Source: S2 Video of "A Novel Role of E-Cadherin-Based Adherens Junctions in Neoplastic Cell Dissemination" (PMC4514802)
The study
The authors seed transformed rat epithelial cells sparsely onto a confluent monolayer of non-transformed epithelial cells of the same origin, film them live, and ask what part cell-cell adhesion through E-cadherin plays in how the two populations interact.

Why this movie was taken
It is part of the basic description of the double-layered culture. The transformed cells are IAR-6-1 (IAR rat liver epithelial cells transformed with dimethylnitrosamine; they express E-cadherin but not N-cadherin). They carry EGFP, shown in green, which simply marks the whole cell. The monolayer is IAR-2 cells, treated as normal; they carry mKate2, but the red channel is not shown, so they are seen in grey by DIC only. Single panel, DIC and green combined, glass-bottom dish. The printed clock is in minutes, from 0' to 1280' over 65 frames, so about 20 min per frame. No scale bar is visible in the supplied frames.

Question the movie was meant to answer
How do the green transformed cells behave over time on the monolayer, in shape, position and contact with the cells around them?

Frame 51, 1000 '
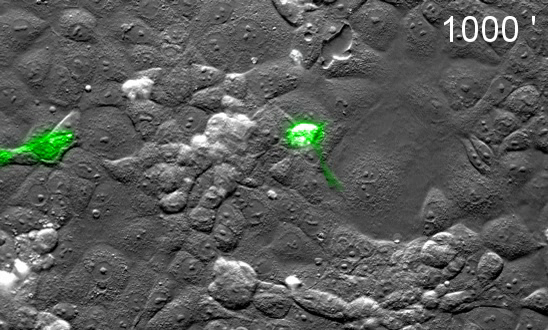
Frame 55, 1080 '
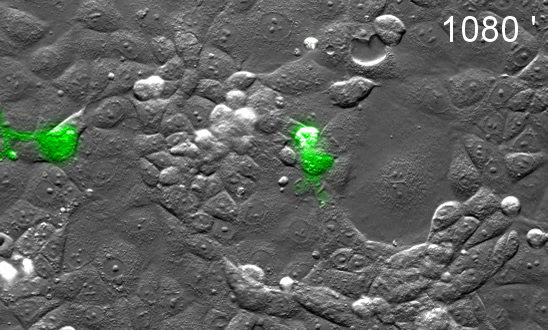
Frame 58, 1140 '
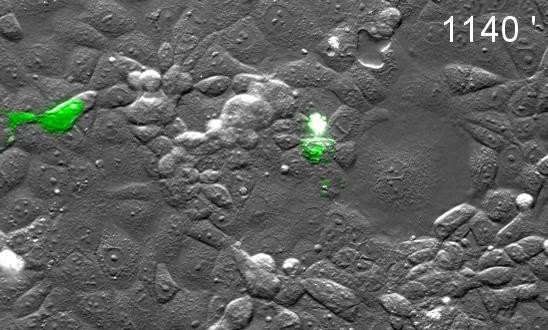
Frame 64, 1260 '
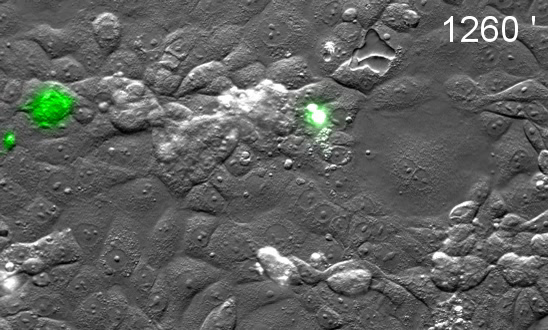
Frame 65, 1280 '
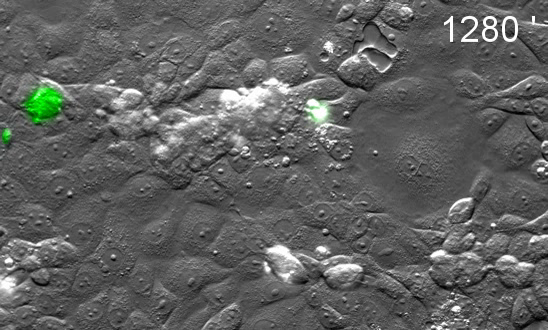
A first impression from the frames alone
The foot blebs and loses EGFP while the cap above it stays bright. Seen: cytoplasm appears to fill a foot by 1060-1080'. An EGFP-poor gap separates it from the cap at 1120', the foot is a blebbed cluster at 1140', and its EGFP is nearly gone by 1200' while the cap stays bright. Established: soluble EGFP leaks when a membrane ruptures and would drain from both parts if they still shared cytoplasm. Inference: the parts were sealed from each other before the foot died. An entering cell may lose its invasive foot at the neck, perhaps cut by IAR-2 closure or its own contraction, leaving a viable cap. Two overlapping cells would look the same. A failed entry that costs the cell its foot would be a barrier mechanism of the sheet.

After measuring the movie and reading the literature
Rounded cell blebs and breaks in two
In one cell in one movie, a transformed cell that had sat round on a normal cell sheet for hours put out a large foot, then body and foot turned lumpy together and the foot lost its green dye while the shrunken body kept some, which looks more like one dying cell breaking up than a live cell losing only its foot.

Untested first: no death marker, nuclear marker, z position or continuity test exists for this file, so cause and mechanism are open. Everything here rests on one event in one cell.

The first reader saw a foot that blebs and loses EGFP beneath a cap that stays bright, and proposed that an entering cell lost its foot at the neck and kept a viable cap.

The loss is real. A round green cell, one body from about 700' to 900', starts to spread at 920' and fills a foot by 1080-1100'. Foot signal peaks at 131,737 at 1100' and falls to 48,639 at 1140' and 2,598 at 1200'. A gap appears at 1120' (46, against about 125 one frame earlier) and the foot is blebbed at 1140'. The cap rim does not fall in step between 1140' and 1200' (16,908 to 20,162). The parts therefore probably stopped sharing cytoplasm before the foot was empty. That they were sealed before the foot began to die is not shown: a dip at 1060' refilled, and no dip is resolved at 1160'.

The viable cap is not shown either. Its whiteness is mostly saturated DIC, which this overlay leaves white whatever the EGFP. It looks beaded in the frame in which the foot blebs. Its area falls from 387-523 px while round to 248-324 px from 1120' on, with no re-spreading. Against my reading, the outline was already irregular during live spreading, so lobing does not prove death, and the rim still holds EGFP at the end, although the last value is the lowest.

One other green body in this movie separates into two pieces at 620' and the pieces lose EGFP at different times. It may be two cells, so it supports the comparison only weakly.

I favour death and break-up of one whole cell (about 0.5), over a neck cut first (0.22) and two cells (0.2).

Nothing repeats it: 0 of 5 movies. In 3 of 3 entry movies the foot persists and entry continues; S3 stays on top and the S10 mutant does not enter.

The paper does not report it. The only figure from this movie stops at 800', Figs 3 to 6 show other cells, and the closest remark is extrusion after glass attachment, data not shown. Splitting of transformed cells across an epithelium is published for vSrc and KRasV12 in zebrafish. What remains new is one ambiguous example in a cell that came from above, so interest is low.

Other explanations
1. Neck cut first, by IAR-2 closure or own contraction, with foot death following (first reader): about 0.22. For: the gap at 1120' comes one frame before blebbing; the cap rim does not follow the foot; such splitting is published for transformed cells (PMC6224566, PMC8664939). Against: cap and foot change together at 1140'; the 1060' dip refilled; no closing ring or IAR-2 edge is resolved. The added claim of a viable cap is not shown: no spreading or movement after 1140'.
2. Two cells, overlapping or daughters of a late division: about 0.2. For: no nucleus can be assigned to either part, and the foot is cell-sized. Against: one round body at 700-900', foot grows from it, cap signal and area fall as the foot fills; mass transfer does not exclude division.
3. Display or focus artefact explaining the whole contrast: about 0.05. The foot loss is real; the apparent brightness of the cap core is largely saturated DIC.
4. Uptake of the foot by IAR-2 cells: compatible with any of these; beads lie around an IAR-2 nucleus at 1240-1280'; not testable without the red channel. The remaining few per cent is unassigned.

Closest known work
Nearest: PMC6224566 (passages opened). Zebrafish vSrc cells round up and split into apical and basal fragments; the larger apical part later dies; caspase-3 negative, not due to apoptosis. Same: a transformed cell in two parts at an epithelium, with death. Different: in vivo, the cell begins within the layer, and the ring was imaged.
PMC8664939 (passages opened): KRasV12 cells leaving basally pinch off the apical membrane with blebbing and green loss; many die, and engulfed fragments lose EGFP rapidly. Different: the apical part is discarded.
PMC12401683 and PMC6288192 (passages opened): apoptotic cells bleb, extend protrusions and detach bodies, then permeabilise. No invasion; the passages read do not compare EGFP loss between pieces of one cell.
PMC4514802 (source, opened): extrusion after glass attachment, data not shown.
What is left as new: only a single ambiguous example in a cell that came from above the sheet.

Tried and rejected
Cap brightness as EGFP: rejected, white DIC stays white in this overlay. Normalising the cap rim to the left green cell: rejected, that cell changes area, leaves the frame and fluctuates. The gap as proof of a cut: rejected, the 1060' dip refilled. Cap outline as a death test: run and not decisive, since spreading also lowers solidity. Counting nuclei: not resolvable. Bleaching or drift: rejected. Searches for severed feet in tumour cell transmigration gave nothing closer.

